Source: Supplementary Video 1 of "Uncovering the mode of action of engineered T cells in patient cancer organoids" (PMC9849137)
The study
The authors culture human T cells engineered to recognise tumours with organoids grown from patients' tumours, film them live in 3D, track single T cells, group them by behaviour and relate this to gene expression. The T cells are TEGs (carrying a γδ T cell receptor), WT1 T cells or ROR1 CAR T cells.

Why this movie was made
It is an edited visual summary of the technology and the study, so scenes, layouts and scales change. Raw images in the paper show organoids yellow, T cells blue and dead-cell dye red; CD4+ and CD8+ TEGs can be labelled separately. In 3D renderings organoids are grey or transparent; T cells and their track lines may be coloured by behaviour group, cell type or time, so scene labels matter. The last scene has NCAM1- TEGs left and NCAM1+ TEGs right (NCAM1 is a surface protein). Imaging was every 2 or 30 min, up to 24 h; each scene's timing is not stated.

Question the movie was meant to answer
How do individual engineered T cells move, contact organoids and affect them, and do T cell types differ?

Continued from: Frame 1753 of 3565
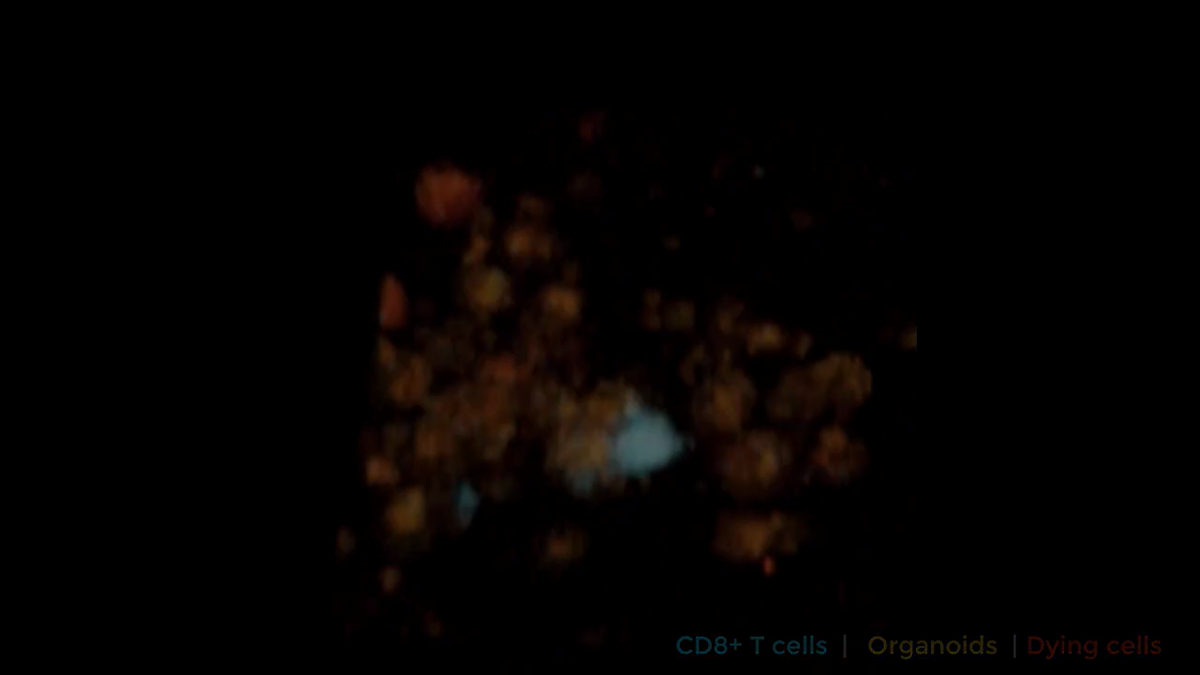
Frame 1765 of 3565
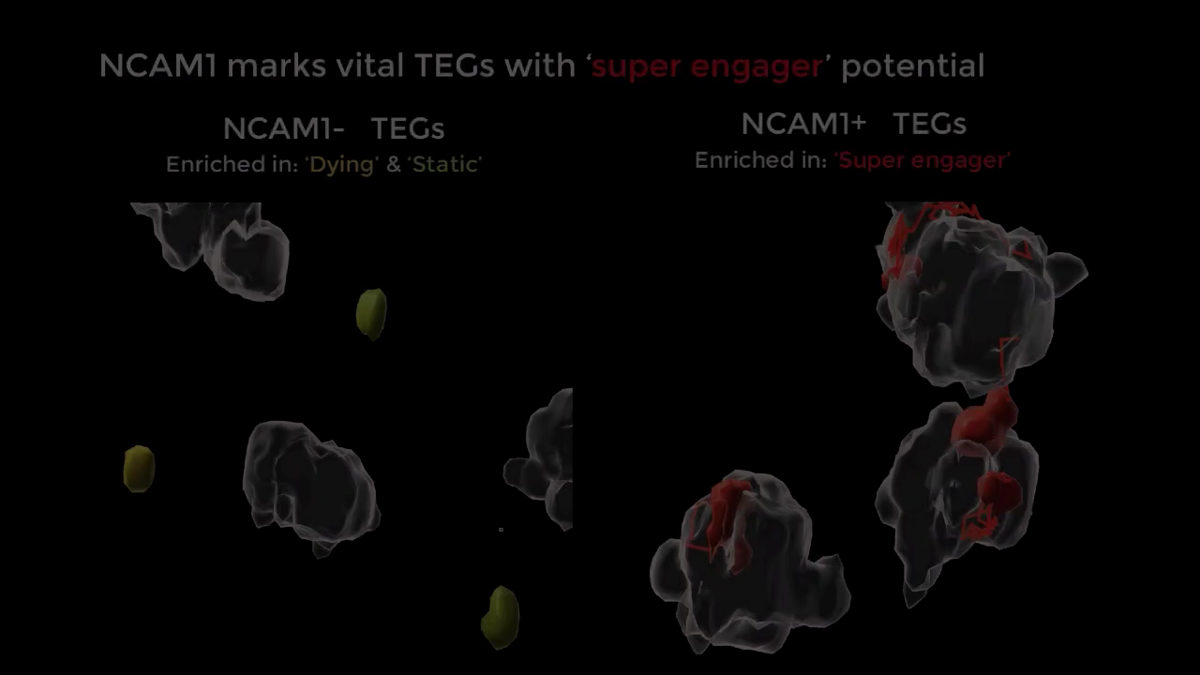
NCAM1 now offers a molecular handle on the TEG behaviours: NCAM1+ cells are labelled as enriched in "super engagers", NCAM1- cells in "dying" and "static" ones. The CD8+ killing scene ended by an edit, and these are different cells. The NCAM1+ TEGs are irregular or elongated, lie on tumour organoids and carry folded tracks over their surfaces, as crawling cells held by receptor contact would. One sits where two organoids meet, so it could sample both. The NCAM1- TEGs are compact ovals alone in the gaps, without visible tracks, which fits lost polarity and little actin-driven movement.

From other work, NCAM1 (CD56) on T cells accompanies a cytotoxic, granzyme-rich state. It may also aid adhesion, but could simply mark fitter cells. Only the enriched classes seem to be drawn, so the contrast is partly selected. The organoids are still whole on both sides and no dye is shown, so killing cannot yet be compared.

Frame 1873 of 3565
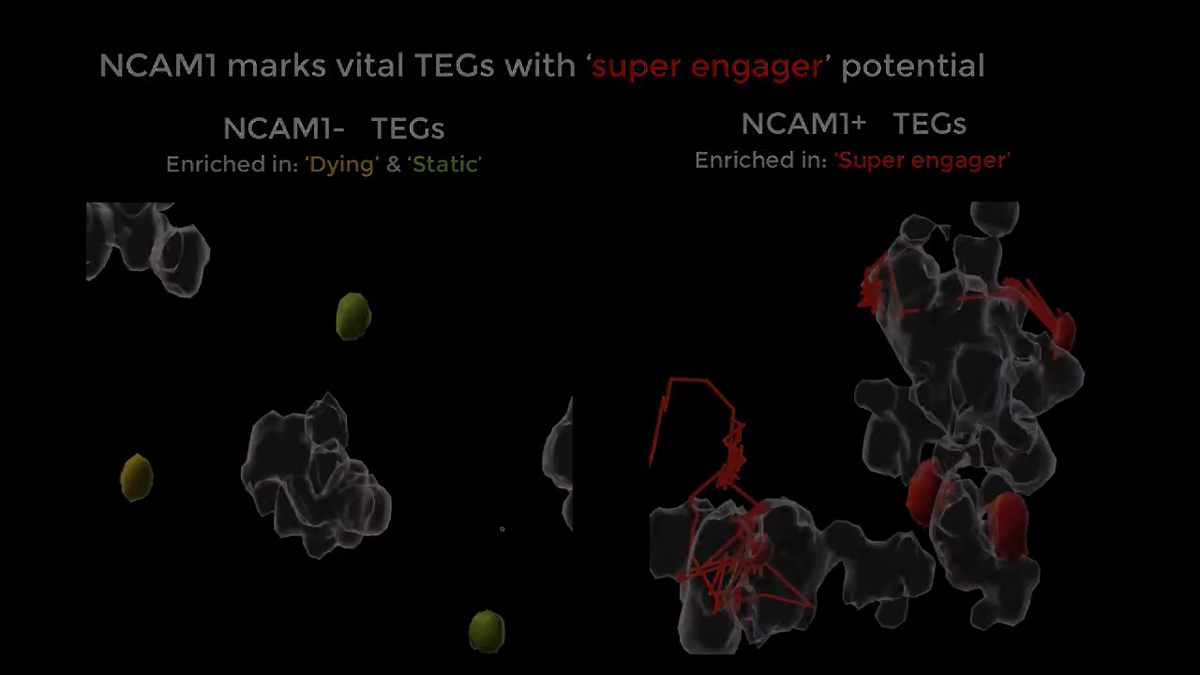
NCAM1+ TEGs keep crawling while staying on or beside tumour, whereas the NCAM1- TEGs hardly leave their starting places. On the NCAM1+ side, cells change from elongated to rounded and their tracks fold into dense knots over the organoids, as repeated probing held by receptor signalling would produce. One cell sits just off an organoid's top for much of the interval, and a long looping track reaches the nearby gap, so engagement includes excursions. The NCAM1- "static" cells stay compact in the gaps. The "dying" cell shows one short, straight path, which could be passive drift as easily as crawling.

The NCAM1+ organoids change from broad masses to strings of rounded lobes, with pieces spreading into the space between them, probably through killing and lost adhesion. The central NCAM1- organoid also becomes lobed, though less dispersed, without any drawn TEG touching it. Undrawn T cells or normal remodelling could contribute, and without dye the difference in killing remains suggestive.

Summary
Engineered T cells crawl between organoids, hold on to tumour when their receptor is probably triggered, and then search again, stay or fail. The movie joins separate experiments, so its scenes are not one time course. A T cell shrank one organoid, left it and probably moved on to three tumour cells, one of which faded under contact (frames 229-337). One organoid, replayed twice, went from whole to separate dead cells as T cells gathered (frames 445-499 and 773-877). TEG-001 wells showed the most death; wells without T cells or with control TEG-LM1 showed less (frames 547-625). By the clock, 13T was mostly intact at about 5 h and nearly destroyed by 20 h, while M1837 survived among similar numbers of T cells (frames 653-761). In sensitive cultures, organoid death stayed low for about 2 h, then reached about 60-100% by 22 h (frame 1161). TEGs were sorted into nine behaviours (frames 1265-1361); organoids broke up by about 7:57, probably hours, and "super engager" tracks knotted over many of them (frames 1391-1577). One CD8+ TEG stayed on an organoid as it broke up from the outside inward (frames 1589-1753, no readable clock). NCAM1+ TEGs kept crawling on tumour while NCAM1- TEGs hardly moved (frames 1765-1873).

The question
Largely answered, though single deaths are hard to assign. Movement is clearest: TEGs range from long searches to folded tracks on tumour to near immobility (frames 1209-1577). Contact accompanies tumour cell death in the followed T cell (frames 229-337), the high-killing organoid and the CD8+ TEG, and the TEG-LM1 control points to receptor-dependent killing, but undrawn T cells could contribute. NCAM1 matters for outcome: the later graph gives higher killing by NCAM1+ than NCAM1- CD8+ TEGs in 34T, 27T and 10T (frames 1945-2005). T cell products also differ. WT1 and ROR1 CAR T cells both show all the behaviour classes and erode organoids, the CAR T cells reducing theirs to remnants by about 21 h (frames 2053-2281). On the same tumour, CAR T cells have more "super engagers" and more "dying" cells than WT1 T cells or TEGs (frame 2335). I saw no side-by-side CD4+ and CD8+ comparison.

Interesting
1. Sibling organoids diverged: one died after several T cells gathered, while another took two brief visible contacts and showed only a small passing dye spot (frames 769-877). Either target sensitivity or chance visits could explain this. The difference is clear, the cause uncertain. Test: deliver equal numbers of T cells to single organoids, then measure BTN3A/BTN2A1 and granzyme resistance.

2. The intermediate organoid shed stained cells yet kept a closed, smooth core (frame 877). Survivors may extrude dying neighbours and reseal the epithelium, limiting T cell access. Moderate confidence in the shedding, low in resealing. Test: image actin and junction reporters, and block Rho kinase in tumour cells only.

3. Loose, grape-like 13T died while smooth, compact M1837 survived (frames 653-761). Tight adhesion might restrict exposed tumour surface, but two tumours cannot separate this from ligand display. The later finding that added interferon-β raises killing in 34T, 27T and 10T (frame 3241) shows that sensitivity can be shifted, though it does not say whether tumour or T cell responds. Low confidence in adhesion. Test: alter E-cadherin adhesion within one tumour line, check ligand levels and compare killing; dissociated M1837 cells would show whether resistance is intrinsic.

